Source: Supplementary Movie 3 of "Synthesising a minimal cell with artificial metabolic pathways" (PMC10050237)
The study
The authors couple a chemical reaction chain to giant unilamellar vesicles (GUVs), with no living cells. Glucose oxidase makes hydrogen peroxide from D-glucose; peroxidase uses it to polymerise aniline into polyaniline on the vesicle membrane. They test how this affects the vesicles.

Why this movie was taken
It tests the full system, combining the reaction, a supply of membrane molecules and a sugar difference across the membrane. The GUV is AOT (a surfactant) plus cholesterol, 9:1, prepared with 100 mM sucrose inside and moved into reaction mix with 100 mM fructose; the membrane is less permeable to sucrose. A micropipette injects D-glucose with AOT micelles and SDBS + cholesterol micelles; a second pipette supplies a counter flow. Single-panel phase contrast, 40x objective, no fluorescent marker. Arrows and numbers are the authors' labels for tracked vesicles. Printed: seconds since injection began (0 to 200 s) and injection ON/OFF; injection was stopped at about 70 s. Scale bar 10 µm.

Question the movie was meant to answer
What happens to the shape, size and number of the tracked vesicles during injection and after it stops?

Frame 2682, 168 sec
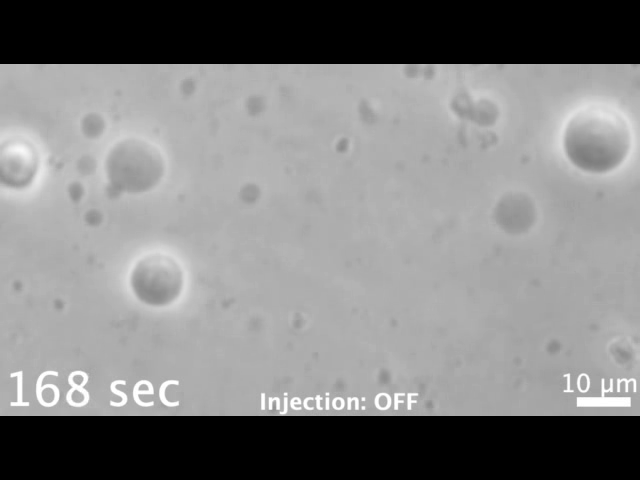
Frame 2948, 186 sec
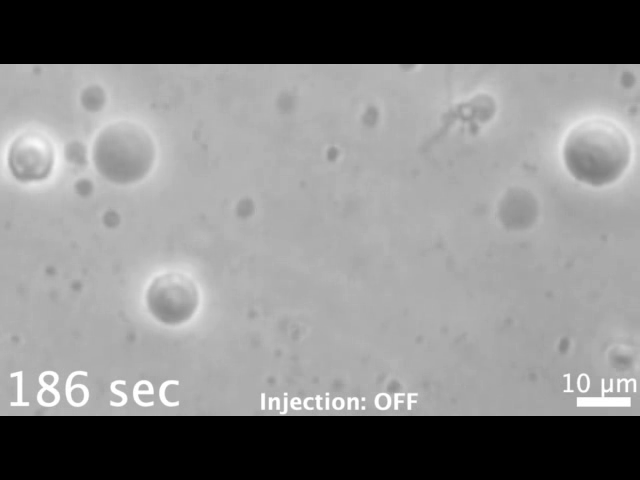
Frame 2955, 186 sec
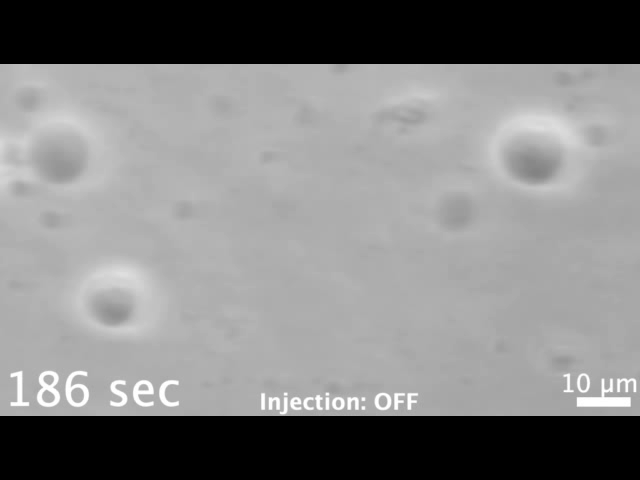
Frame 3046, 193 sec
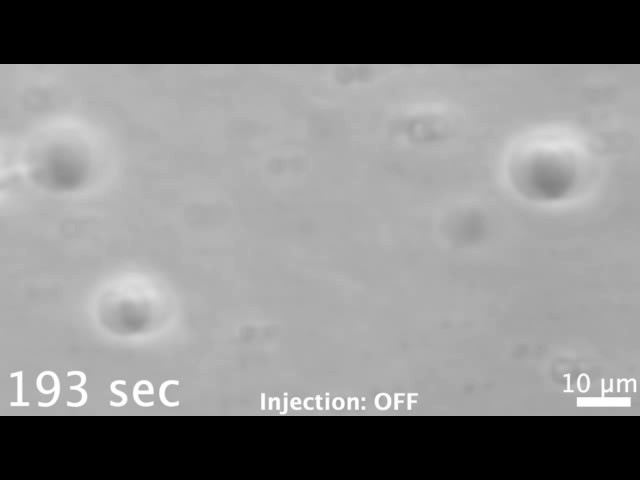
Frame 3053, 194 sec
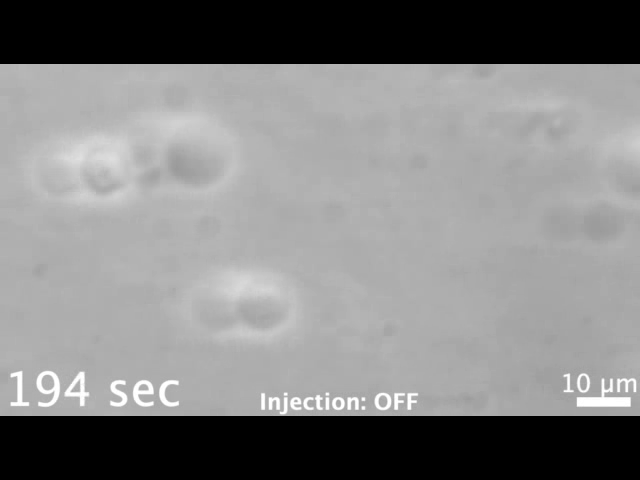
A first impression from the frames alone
Delayed, abrupt swelling of one daughter about 90 s after the supply stopped. Seen: 3a holds about 10.1-10.2 µm from the end of injection to about 160 s, then widens to about 12.2 µm by 200 s. It is briefly out of round, then rounds up again. The 7.5 µm sphere, 3b and 2b hardly change meanwhile, so a general focus drift is unlikely. Established: a bilayer stretches only a few percent before it breaks, so a true sphere needs about 40% more membrane. Inference: uniform leftover micelles should feed all the vesicles, so a late start in one vesicle suggests a local trigger. Possible triggers are fusion with adhering vesicles, opening of a hidden membrane store, or a change in permeability. Flattening onto the glass would also widen and pale the outline. It would need spare area or lost volume, and would mean less or no real growth.

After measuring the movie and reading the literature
One daughter vesicle swells late after feeding stops
In one movie, one artificial vesicle (of four measured) kept a steady size for about 90 seconds after its supply was cut, became floppy, and then widened by a fifth in about 40 seconds; the paper's own graph already shows this late rise, but the text that was read does not discuss it.

The deciding tests, height, membrane area and trapped volume, cannot be run on this movie, and the one other movie able to show a repeat does not (0 of 1). What follows is one event in one vesicle out of four measured.

The authors feed a surfactant vesicle, let it divide, stop feeding at about 70 s and wait for the offspring to refill. The first reader noticed that daughter 3a stays the same size for a long time and then widens. The pixels confirm it. 3a measures 10.1-10.3 µm from 106 to 160 s, starts to widen at about 161 s and reaches 12.2 µm at 200 s, while 3b, 2b and a 7.5 µm sphere end within about 1.2% of where they were. Refocusing disturbs single frames, sometimes several vesicles together, but those shifts reverse. It is a ramp of about 40 s rather than a jump. One correction: 3b was not idle after feeding. It grew from 8.5 to 9.6 µm before 155 s, so the offspring refill at different times.

Closer viewing adds a sequence. From about frame 2521 the outline of 3a is wavy. A dark body at its lower left becomes an external bud and disappears between frames 2707 and 2713; the widening continues. The bud holds about 6% of 3a's area, against the 45% a true sphere would need, so it cannot be the main source. Other small neighbours persist.

My preferred account, about 45%, is that membrane became available late and the built-in sucrose/fructose inflation then filled it. The paper describes that inflation and says re-fusion is frequent. The main rival, about 25%, is flattening: a floppy vesicle needs only about 6% extra area to look this wide. A slight earlier shrinkage and a 20% paling of the whole disc fit flattening or leakage as well; an almost unchanged centre, a round final outline and drift relative to a neighbour argue mildly the other way. The ramp is about ten times faster than the authors' unfed control, which differs in composition and feeding.

The source paper already plots the event. Fig. 5b shows 3a flat to 135 s, slightly raised at 170 s and sharply up at 200 s. The text I read does not comment on the delay, the floppy phase or the bud. Area returned from buds during swelling is known in lipid vesicles (PMC10859933). The finding is real as a wider outline, already plotted, and of unproven cause.

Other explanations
1. Flattening of a floppy vesicle with little or no volume gain, about 25%. For: an oblate shape of equal volume and 1.2 times the radius needs only about 6% more area (my calculation); sucrose-filled vesicles lie at the chamber bottom; 3a was floppy; whole-disc contrast paled about 20%. Against: 3a drifts about 8 µm relative to the 7.5 µm sphere over 150-200 s, so it is not firmly stuck, unless that sphere is what moved; the outline ends round with a sharper rim; centre contrast barely changed. Dilution of a fixed sucrose load also predicts paling, so contrast cannot decide.
2. Rise in permeability or a transient pore, about 12%. For: fast rate, slight earlier shrinkage, paling. Against: it does not supply membrane.
3. Fusion with visible neighbours as the main source, about 7%. For: one bud vanishes. Against: it covers at most about 1/6 of the area; the two small vesicles on the left and the ringed vesicle persist; the ramp runs before and after the event.
4. Local residual micelle plume, about 5%: not excluded; three neighbours do not respond.
5. Focus or detection artefact, about 3%. For: fits do shift with focus. Against: shifts reverse, neighbours flat, and the authors' own Fig. 5b shows the same rise.

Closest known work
PMC10050237 (source, opened; nearest): same vesicle and same late rise plotted in Fig. 5b. Left over: finer timing (onset about 161 s), the floppy phase and the bud loss, all from one vesicle.
PMC10859933 (opened): sucrose-filled lipid vesicles under osmotic cycles; buds formed on deflation are reincorporated on inflation and give area to the swelling mother. Same: bud area feeds swelling. Differs: phospholipid, imposed osmotic steps, inward buds, no surfactant feeding.
PMC8564416 (opened): plasma-membrane vesicles draw area from internal nanotubes under tension. Same: hidden reservoir. Differs: pulled by pipette, no osmotic growth.
PMC6096984 (abstract only): light drives budding and bud retraction, over 5% area change.
PMC9224789 (review, abstract only): shape change, budding and division of giant vesicles.

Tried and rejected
First circle fit gave offset circles on strongly shaded vesicles; replaced by a two-stage fit checked by overlay. First tracks swapped vesicles after stage jumps (after ~186 s; 2b at 151-171 s); re-seeded by segment. The 7.5 µm sphere before 100 s and 2b before 105 s are unreliable (overlap, defocus) and not used. Movie 4 tracks after about 60-80 s are partly lost; only stable stretches used. Contrast was tried as a test of flattening versus dilution; centre and whole-disc values disagree and it cannot separate them. A water-permeability limit was dropped: exponents in the extracted supplement are garbled and the plotted sucrose/sucrose curve shows fast water entry.

